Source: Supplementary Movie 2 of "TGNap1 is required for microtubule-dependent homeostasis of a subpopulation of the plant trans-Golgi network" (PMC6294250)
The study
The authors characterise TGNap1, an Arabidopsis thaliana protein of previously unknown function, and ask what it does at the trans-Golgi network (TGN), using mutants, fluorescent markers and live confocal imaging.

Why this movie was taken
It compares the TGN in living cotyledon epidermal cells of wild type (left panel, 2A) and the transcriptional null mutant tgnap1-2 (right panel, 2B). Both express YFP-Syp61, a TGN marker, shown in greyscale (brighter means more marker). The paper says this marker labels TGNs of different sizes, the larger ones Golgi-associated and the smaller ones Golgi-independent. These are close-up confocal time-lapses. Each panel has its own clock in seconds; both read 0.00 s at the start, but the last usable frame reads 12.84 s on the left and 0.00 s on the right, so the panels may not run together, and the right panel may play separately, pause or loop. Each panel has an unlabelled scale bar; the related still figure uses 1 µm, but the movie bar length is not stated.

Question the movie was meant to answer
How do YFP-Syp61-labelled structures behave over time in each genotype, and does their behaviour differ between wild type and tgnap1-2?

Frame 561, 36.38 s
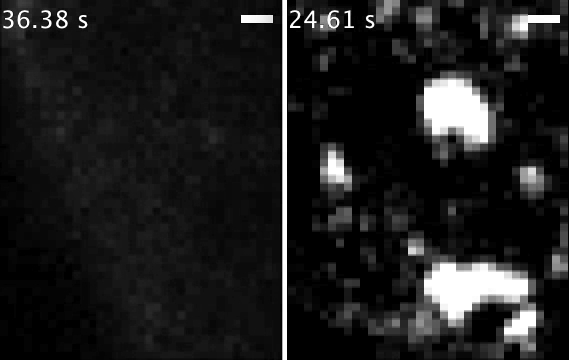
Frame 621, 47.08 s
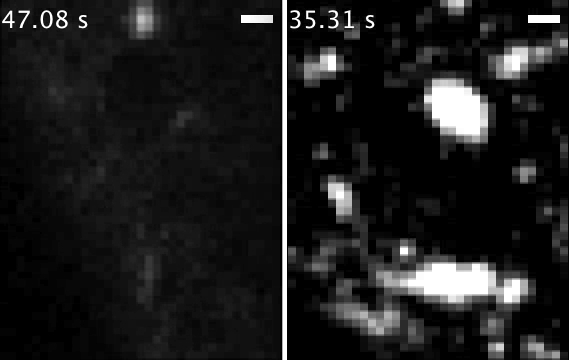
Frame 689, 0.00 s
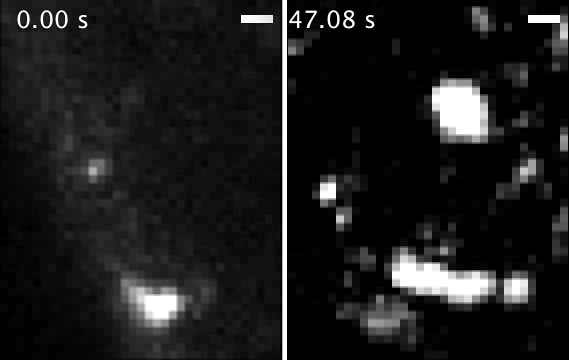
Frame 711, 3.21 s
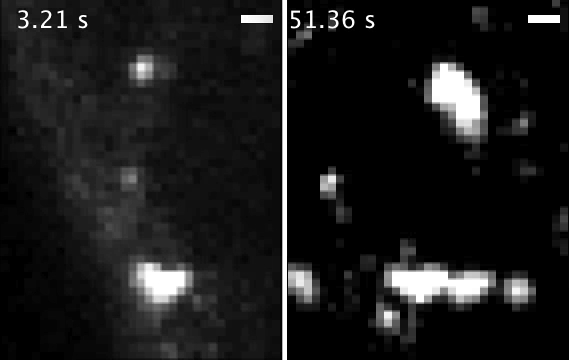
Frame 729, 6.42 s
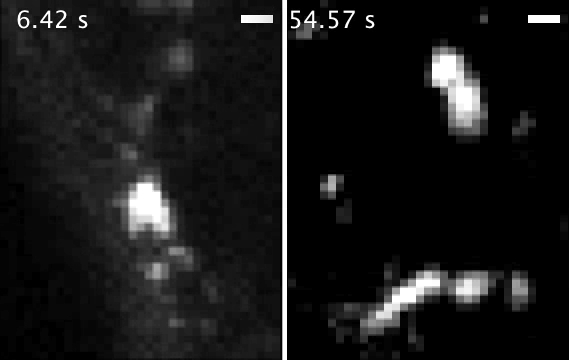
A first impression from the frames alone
A round TGN body sits against the free end of the anchored tgnap1-2 TGN and lies about one scale bar away one frame later. Seen: at 34-36 s this end tapers into a dim extension with spots beyond it. At 40.66 s a bright round body is almost in contact with the end, parted by a very narrow gap. At 41.73 s a dimmer round body lies roughly one scale bar farther out, and by 43.87 s it is gone. The earlier notes say the large mutant TGNs do not release neighbours and do not describe this event. Inference: it is a candidate release of a small TGN without TGNap1, at a speed similar to the wild-type run. If real, formation or departure of Golgi-independent TGNs is reduced or slowed rather than absent. A small TGN that paused at the end while passing fits equally well, because no connection is resolved and spots already lay beyond this end at 36 s.

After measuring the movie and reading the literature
Spot beside mutant organelle: budding not shown
In one mutant cell a small bright spot really does touch the end of a large trafficking organelle for one frame and sits a little farther away in the next, but a similar spot lay nearby one second earlier, so the movie cannot show whether it budded off, passed by or rode on a short extension.

The plant trans-Golgi network sheds small Golgi-independent TGNs from larger ones, and the source paper argues that TGNap1 assists this along microtubules. The question was whether a single event in the tgnap1-2 panel, near 40.7 s, is such a release at the free end of a large TGN.

What cannot be tested comes first. Release needs continuity of membrane between the large TGN and the departing body. The movie has one image per second, one plane, a saturated TGN and no Golgi marker. Of the two visits to this free end, 0 of 2 have a resolved origin.

The observation itself is sound. The free-end zone goes from 20 to 123 to 19 in successive frames, and a body then lies 1.1 scale bars farther out before vanishing. The other passes are replays. The "narrow gap" is a single pixel column that is not dark.

The intervening frame changes the reading. At 39.59 s a bright body sits between the two large TGNs and is absent a frame before and after. A dim streak joins it to the free end, with mean 71 against 1 to 17 on parallel lines. It could be a mobile TGN heading for the free end, or the tip of a short extension. Linking it to the next frame is inference, and requires faster movement than the one visitor that could be tracked. That visitor enters from outside, lies against the same TGN at 40.7-41.7 s and leaves, so passing contact can mimic attachment here. The tip of the TGN does not shorten when the body goes, but its area fluctuates by about as much as the body, so no loss can be excluded.

In favour of release, the same spot was occupied at 36.38 s with spots farther out afterwards, and contacts occurred around this TGN but not the upper one. I put passage at 50%, release at 20%, an extension at 20% and unrelated focus crossings at 10%.

The wider conclusion is the paper's own: budding is delayed, not abolished, in tgnap1-2. Fig. 7g marks the bead at the opposite end and prints this free-end body unmarked. Its 41.73 s panel looks like movie clock 40.66 s. Detachment of SYP61-labelled membrane has been shown with Golgi and clathrin markers in wild-type roots (PMC7997971).

For this one cell, the free-end body should not be counted as a birth.

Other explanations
1. Release from the free end, about 20%. For: contact, then separation outward; the same spot occupied at 36.38 s with spots farther out next; the paper accepts delayed detachment in this mutant. Against: no growing bud in the frames before (28, 20), no tip shortening, another candidate source at 39.59 s.

2. A tubule or tether from the free end, with the 39.59 s body on it, which swung or retracted, about 20%. For: the streak (71 versus 1 to 17) runs from body to free end; an extension is visible on the wild-type TGN at 7.49 s. Against: one frame only; a motion streak is not excluded.

3. Unrelated bodies crossing the focal plane, about 10%. For: single plane, one-frame lifetimes. Against: the order and streak would be chance.

Drift, replay or display fault: rejected; the upper TGN stays within about 2 px.

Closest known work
PMC6294250 (source, opened): delayed GI-TGN detachment in tgnap1-2 from this same movie, judged at the bead end. PMC7997971 (opened): nearest independent result; SYP61-labelled membrane detaches from a Golgi-associated TGN as a GI-TGN in wild-type Arabidopsis root cells, with Golgi and clathrin markers and intensity curves; no tgnap1 mutant. PMC10567756 (opened, passages only): cites reduced TGN budding in tgnap1-2; no release event in the passages read. Left as new: only one unmarked, unresolved contact at the opposite end.

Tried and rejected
Repeat across passes: replays. Area loss at departure: no step, but the test cannot detect a loss of this size. Contact-range bodies around the two large TGNs from 28.9 s on: 8 detections near the lower TGN, 0 near the upper; several belong to one visitor, so this is not a rate. It also means contacts are not evenly spread, which fits either a local transit route or a local budding site. Wild-type release rate: not attempted, one cell per genotype and different display ranges. Numerical matching to Fig. 7g: the file was not in the sandbox, so it was matched by eye. The first submission called the streak near noise; a check contradicts that and it is corrected.

